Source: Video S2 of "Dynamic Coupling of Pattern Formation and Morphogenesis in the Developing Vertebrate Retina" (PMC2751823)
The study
The authors image living zebrafish embryos and manipulate Fgf signalling and the transcription factor Foxg1 to ask how cells of the future retina acquire their positions along the nasal-temporal axis while the eye is taking shape.

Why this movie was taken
It follows individual cells during optic cup formation in an embryo with no drug treatment or gene knockdown described. The host is Tg(Bactin:HRAS-EGFP)vu119, with membrane-targeted GFP outlining cells (green). A transplanted clone of DsRed2-expressing cells (red) lies in the outer layer of the optic cup, the layer facing the surface ectoderm and lens. The view is a cross-section through one half of the forebrain, dorsal up and lateral to the left; the paper calls the distal edge of the cup the ridge. One panel, each frame a single confocal section, 5 min apart, from 18 to 21 somites (18ss to 21ss); the printed clock (hours:minutes) runs from 0:00 to 1:25. No scale bar.

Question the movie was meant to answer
Do the labelled outer-layer cells change position or shape during this period, and if so, which cells, in what direction and by how much?

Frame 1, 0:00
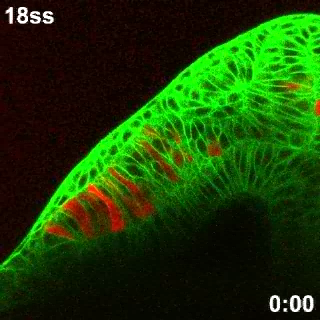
The zebrafish eye begins as an optic vesicle, an epithelial outpocketing of the forebrain, which folds into a two-layered cup. The outer layer, facing the surface ectoderm and lens, is mainly prospective neural retina. In zebrafish, other work shows that cells of the opposite layer also move around the rim into the retina (PMC4337729). These progenitors form a pseudostratified epithelium, basal ends toward the ectoderm and apical ends toward the interior, so a cell can change shape or slide past neighbours while the sheet stays intact. Membrane GFP outlines all host cells, and the DsRed2 clone shows whether individual progenitors hold their place, shift together or spread as the cup forms, which bears on how nasal-temporal positions arise.

At 18 somites the outer layer is already a coherent epithelium under the ectoderm. The most distal labelled progenitor is a short wedge, about half as long as its neighbours, with its basal end leaning toward the rim; the next ones are tall and narrow, tapering toward the ectoderm. Labelled cells extend medially, interspersed with unlabelled ones, giving a starting spread against which to measure displacement. One compact, rounded labelled cell lies medially; it may be preparing to divide or simply cut across its long axis. More dorsomedially, cells fan around a bright membrane focus in the notch between forebrain, retinal layer and the ectodermal cell cluster beneath the skin, probably the olfactory placode. The neural cells there probably converge with their basal ends, since their apical ends face the midline and the optic lumen. One frame cannot reveal movement.

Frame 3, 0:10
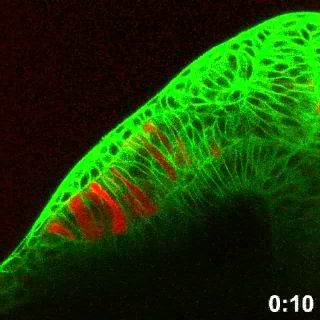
The retinal progenitors largely hold their order over these first ten minutes, and the outer layer stays a continuous epithelium. The lateral labelled cells may be starting to shift medially: the bright, tall progenitor and the group just lateral to it lie slightly farther from the distal edge, by about a quarter of a cell width, while the membrane focus beside the forebrain hardly moves. The cells keep their shapes, with their ends toward the ectoderm still aligned, so any displacement looks more like a shared movement of the sheet than individual migration. It is still too small to separate from a slight change of focal plane.

Such a change is likely, because the forebrain labelled cells fade and the medial clone's small fragments give way to longer profiles, probably different slices through elongated cells rather than rapid growth. The rounded medial cell shrinks and dims in place with no visible division, which weakens the suggestion that it was entering mitosis.

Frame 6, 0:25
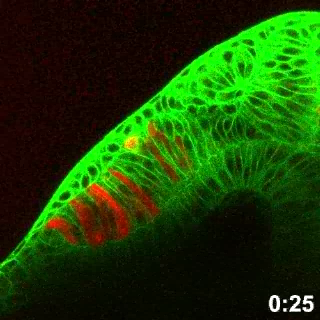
The lateral retinal progenitors are changing shape more than position. Their basal ends stay close to where they were along the ectoderm while their deeper ends extend inward. The most distal labelled cell goes from a short wedge to a longer, curved profile, its basal portion broadening and creeping medially by at most half a cell width, and its two medial neighbours reach deeper by less than a cell width. The more medial labelled cells barely move, and the order of cells is kept. The slight medial shift seen earlier has stopped in the tall neighbours but goes on at the distal cell's basal end, so a change of focus alone may not explain it there.

Lengthening along the apicobasal axis while the basal contacts hold would thicken the sheet and could help it bend near the rim, but a tilt of the cells into the plane would look similar. In other work the overall thickness of the folding zebrafish retina stays constant (PMC5110244), so any lengthening may be local to the thin distal edge.

A compact labelled profile brightens at the ectoderm-retina boundary. Retinal progenitors normally divide apically, so this is probably a cell body or basal process entering the section, or a labelled ectodermal cell, rather than a retinal mitosis. The small, rounded medial cell has left the plane without any visible division.

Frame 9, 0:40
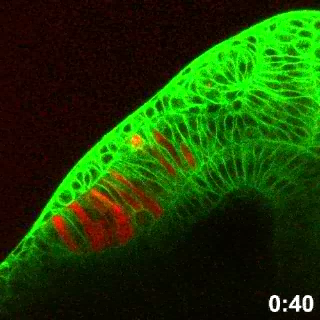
The most distal labelled progenitor is straightening into a column rather than travelling through the retina. It loses its curve over these 15 minutes: its basal end shifts medially along the ectoderm by about half a cell width, its deep end reaches further in by somewhat more than that, and the basal gap to its medial neighbour narrows slightly. That neighbour's basal end does not move medially with it, so the change is local packing near the rim, not a shift of the whole layer. Basal crowding with apicobasal lengthening could help bend the sheet, though tilt into the plane still contributes.

The labelled cells keep their order. The more medial cells drift inward by less than a cell width, while the next labelled group resolves into two slender profiles, probably neighbouring cells entering the section rather than a division. Beside their deep ends, a rounded unlabelled cell lies at the apical side, possibly entering mitosis.

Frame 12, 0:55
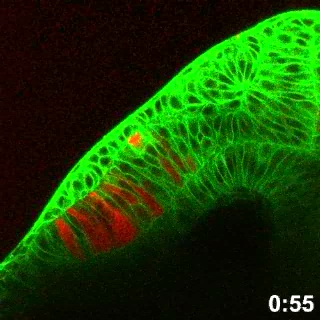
The ectoderm is thickening over the clone, and the retinal layer beneath it is displaced inward. The skin surface stays put, while the boundary between ectoderm and retina moves inward by about a third of a cell width and the facing ectodermal cells look taller, probably early lens placode formation. The most distal labelled cell moves with this surface: both its ends go inward by roughly half a cell width, with almost no sliding along the layer. Curved, unlabelled cells show more clearly between it and the rim. Cells rolling in around the rim, known from other work, could crowd this region, but none is seen entering here.

Its two medial neighbours lean their narrow basal ends slightly toward the rim, which closes much of the remaining basal gap, while their deep portions broaden into a wedge. Nuclei sitting apically or basal narrowing could produce this shape, which would favour inward folding. More medially, one labelled cell sinks by about a cell width as its companions fade, so a focal change contributes there.

The rounded apical cell keeps a compact but less crisp outline without visible daughters, leaving mitosis unproven. The bright boundary profile enlarges but stays with the ectoderm while nearby retinal cells sink, making an ectodermal identity more likely.

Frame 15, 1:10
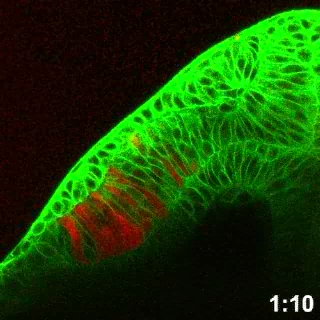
The distal retinal progenitors slide away from the rim at their basal ends and pack together there. The most distal labelled cell's basal end shifts medially along the ectoderm by up to about a cell width while its deep end reaches inward without following, so the cell has swung over and now leans with its basal end medial to its deep end. Its nearest neighbour's basal end follows, but the next one hardly moves. Their deep portions extend inward and medially, strengthening the wedge and its inward-bending geometry. The facing ectoderm now bulges inward, with tall, wedge-like cells over a concave retinal surface, as expected of a forming lens placode; whether it pushes the retina or fills a surface that is folding on its own cannot be told here. The order is kept, and the focus beside the forebrain stays put, so this is more than whole-field drift. Unlabelled cells fill the rim side; they could be pushing, though no entry is resolved.

Farther medially, at the apical seam between the facing epithelial layers, an unlabelled cell of the opposite layer rounds up, then two small, adjacent profiles take its place. This is probably an apical mitosis, with daughters lying along the seam.

The boundary profile dims to a slender streak pointing into the retina, so my leaning toward an ectodermal identity weakens; it may be a progenitor's basal portion leaving the plane.

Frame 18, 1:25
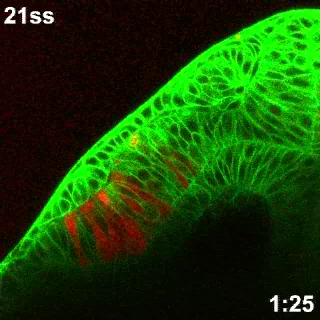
The retinal layer keeps lengthening on the rim side of the clone. Unlabelled cells there, curved and loosely outlined at 1:10, now stand as a row of tall, parallel columns between the rim and the most distal labelled cell. That cell shifts only slightly at its basal end and hardly at all at its deep end, while its neighbour's basal end moves medially by about half a cell width or more and the skin and the focus beside the forebrain stay nearly fixed. This fits cells joining the retina around the rim and crowding the clone, but no individual cell is seen rounding the edge, so local elongation or cells tilting into the plane could contribute.

The ectoderm over the clone is thicker again, and the retinal surface under it stays concave. The labelled wedge separates into tapering columns, so its width partly reflected overlapping neighbours. Order is kept. Since the start, the distal cell's basal end has moved about two cell widths along the layer, its neighbour's about one, and the next two almost none: graded packing within an intact epithelium rather than sliding of the whole sheet.

The boundary profile is compact again at the same site, so its dimming was not a lasting departure from the plane. The presumed daughters are no longer resolved as a pair. Rounded, unlabelled cells come into view beneath the basal face of the opposite layer, possibly mesenchyme such as the neural crest that migrates around the forming eye (PMC7044464).

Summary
The prospective neural retina is a pseudostratified epithelium that can reshape and slide along the ectoderm without losing continuity. Until about 0:25, its labelled progenitors mainly lengthened and held their order. From then on the most distal labelled cell straightened and elongated, and its basal end slid away from the ridge, mostly before 0:40 and between 0:55 and 1:10, while its deep end extended inward without following. It began leaning toward the ridge and ended leaning away from it. From about 0:40 the ectoderm facing the clone thickened inward under a fixed skin, and the retinal surface beneath became concave. Basal ends near the ridge drew together while deep ends spread, giving a wedge (clearest at 1:10) that would favour inward bending. By 1:25, tall unlabelled cells filled the space between ridge and clone.

In other zebrafish work, cells enter the retina around the rim by active migration, and basal shrinkage helps fold it (PMC5380436, PMC5110244). Both would fit here, but no cell was seen rounding the edge, and this movie cannot identify the force. The skin and the membrane focus beside the forebrain stayed nearly fixed, arguing against whole-field drift, although focal changes and tilting cells affect apparent lengths.

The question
Yes: labelled cells changed both position and shape, by an amount that depended on distance from the ridge. Between 0:00 and 1:25, the most distal cell's basal end moved medially along the layer by about two cell widths and the next cell's by about one; the third and fourth showed no net shift along it. Under the thickened ectoderm, the basal surface at the second and third cells also moved inward by about one cell width. Deep ends moved inward further, by nearly three widths in the distal cell, about two in the second and third, and between one and two in the fourth. The distal cell's visible length nearly doubled, while the fourth lengthened only slightly. Order was preserved.

The movie answers partly. Frames 0:25, 0:40, 1:10 and 1:25 show the direction clearly, but single sections leave true length, out-of-plane movement and nasal-temporal displacement unresolved.

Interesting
1. Between the distal and fourth labelled cells, the basal span shrank by about a fifth to a quarter while the deep span widened modestly. The loss lay on the ridge side; the third and fourth cells kept their spacing. That grading suggests compression by cells arriving from the ridge more than uniform basal constriction, but local constriction would look the same. In another embryo of this study (Video S1), cldnb:GFP-labelled cells likewise withdraw from the ridge as unlabelled cells occupy it. I am moderately sure of the geometry, not the cause. Volumetric tracking with basal myosin imaging, plus laser ablation of ridge cells, would separate these.

2. The ectoderm facing the clone became about 40 to 50 percent thicker, all of it inward, and its cells taller and wedge-like by 1:10 to 1:25. This is probably lens placode formation coordinated with retinal packing, and it could explain part of the clone's inward movement. Confidence is moderate to high for the thickening in this section, low for any push on the retina. A lens reporter with three-dimensional height measurements, then local ectoderm ablation, would test it.

3. At the medial apical seam, an unlabelled cell of the opposite layer rounded up, and two small adjacent profiles occupied its site at 1:10. Division may continue during folding, although in other work the flow of cells into the retina persists when division is blocked (PMC4337729). I think mitosis is probable but unproven, since the pair was lost at 1:25. A histone reporter at one-minute intervals, then blocking division, would show whether it occurs and contributes.

